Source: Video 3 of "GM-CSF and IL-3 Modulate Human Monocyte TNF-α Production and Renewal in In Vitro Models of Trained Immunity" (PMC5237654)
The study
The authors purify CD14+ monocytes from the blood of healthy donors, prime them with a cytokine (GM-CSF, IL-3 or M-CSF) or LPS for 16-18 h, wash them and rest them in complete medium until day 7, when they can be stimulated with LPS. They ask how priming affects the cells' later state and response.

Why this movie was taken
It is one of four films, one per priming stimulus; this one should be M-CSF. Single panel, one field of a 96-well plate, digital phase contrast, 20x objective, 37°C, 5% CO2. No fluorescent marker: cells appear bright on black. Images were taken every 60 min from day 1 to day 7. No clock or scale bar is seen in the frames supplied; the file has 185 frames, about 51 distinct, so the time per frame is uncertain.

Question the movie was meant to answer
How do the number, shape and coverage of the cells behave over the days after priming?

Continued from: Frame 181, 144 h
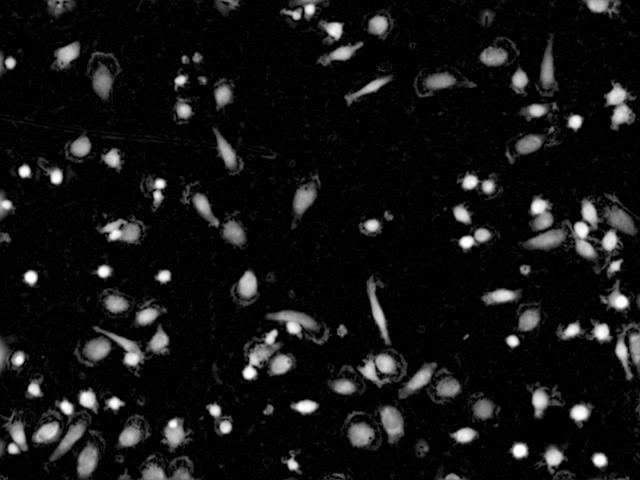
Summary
Blood monocytes need survival signals to avoid apoptosis. In other work M-CSF provides these through CSF1R and promotes macrophage differentiation. At 0 h (about day 1) the cells are mostly compact, many in weakly held clusters with ghosts nearby. Until about 50 h the cells reshuffle with no net loss, and flattening is rare and usually reversible, although one cell is already migrating by 28 h.

From 53–72 h a subset becomes larger and ruffled. By 100 h polarised cells are common, repeatedly extending ruffled fronts and pulling in tapered tails, probably through actin protrusion, actomyosin contraction and delayed adhesion release. As spread cells appear, long-fixed ghosts disappear one by one, usually when a cell lies on them. From about 140 h, more cells have a thin skirt around a thick centre. At 144 h (about day 7) spread, elongated and compact cells coexist, more dispersed than at the start.

Number is flat to 72 h, falls by about a sixth by 80 h, then holds. The film contains 37 distinct images about 4 h apart, so quicker events are missed.

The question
The movie answers this descriptively. Number: about 134 bright cells in the field at the start and 116 at the end, a fall of roughly an eighth, perhaps more because early clusters are undercounted; deaths cannot be separated from departures. Shape: lone cells grow to between two and three times their early area, and the share clearly enlarged rises from under a tenth to about four fifths. Coverage: it roughly doubles, from about 7 to 14% of the field, because cells enlarge rather than multiply, so most substrate stays bare.

The companion films give contrast. With GM-CSF and IL-3, counts rise about 1.6- to 1.8-fold and coverage about fourfold, to nearly half the field. With LPS, most cells stay small and coverage stays near 10–12%. The M-CSF film therefore shows spreading like the other cytokines but no net expansion. Each is one field without an unprimed control, and starting densities differ, so the effect cannot be credited to M-CSF alone.

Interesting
1. Widespread spreading appears days after the cytokine should have been washed out, on a similar timetable in the GM-CSF and IL-3 films but not with LPS. Priming may start a slow programme, or cell-derived or serum factors may sustain it. The delay is clear, its cause unknown. Test: unprimed controls, and CSF1R inhibition or M-CSF neutralisation begun after washing.

2. Compact and spread cells coexist, yet some cells probably switch between forms. These could be reversible states of one population or subsets with different commitment. I am confident of the mixture, moderately of switching. Test: label sparsely, track every few minutes, then stain the same cells for CD14, CD16 and macrophage markers.

3. Of some two dozen fixed ghosts, only about five remain at 144 h, and most losses follow contact with a cell. Differentiating cells may be gaining phagocytic ability, or moving cells may dislodge remnants. The one at lower centre survives repeated contact, so it may lack "eat-me" signals or be stuck to the plastic. I am confident of the losses, moderately of uptake. Test: annexin V and a membrane-impermeant dye, plus feeding pH-sensitive labelled apoptotic cells.

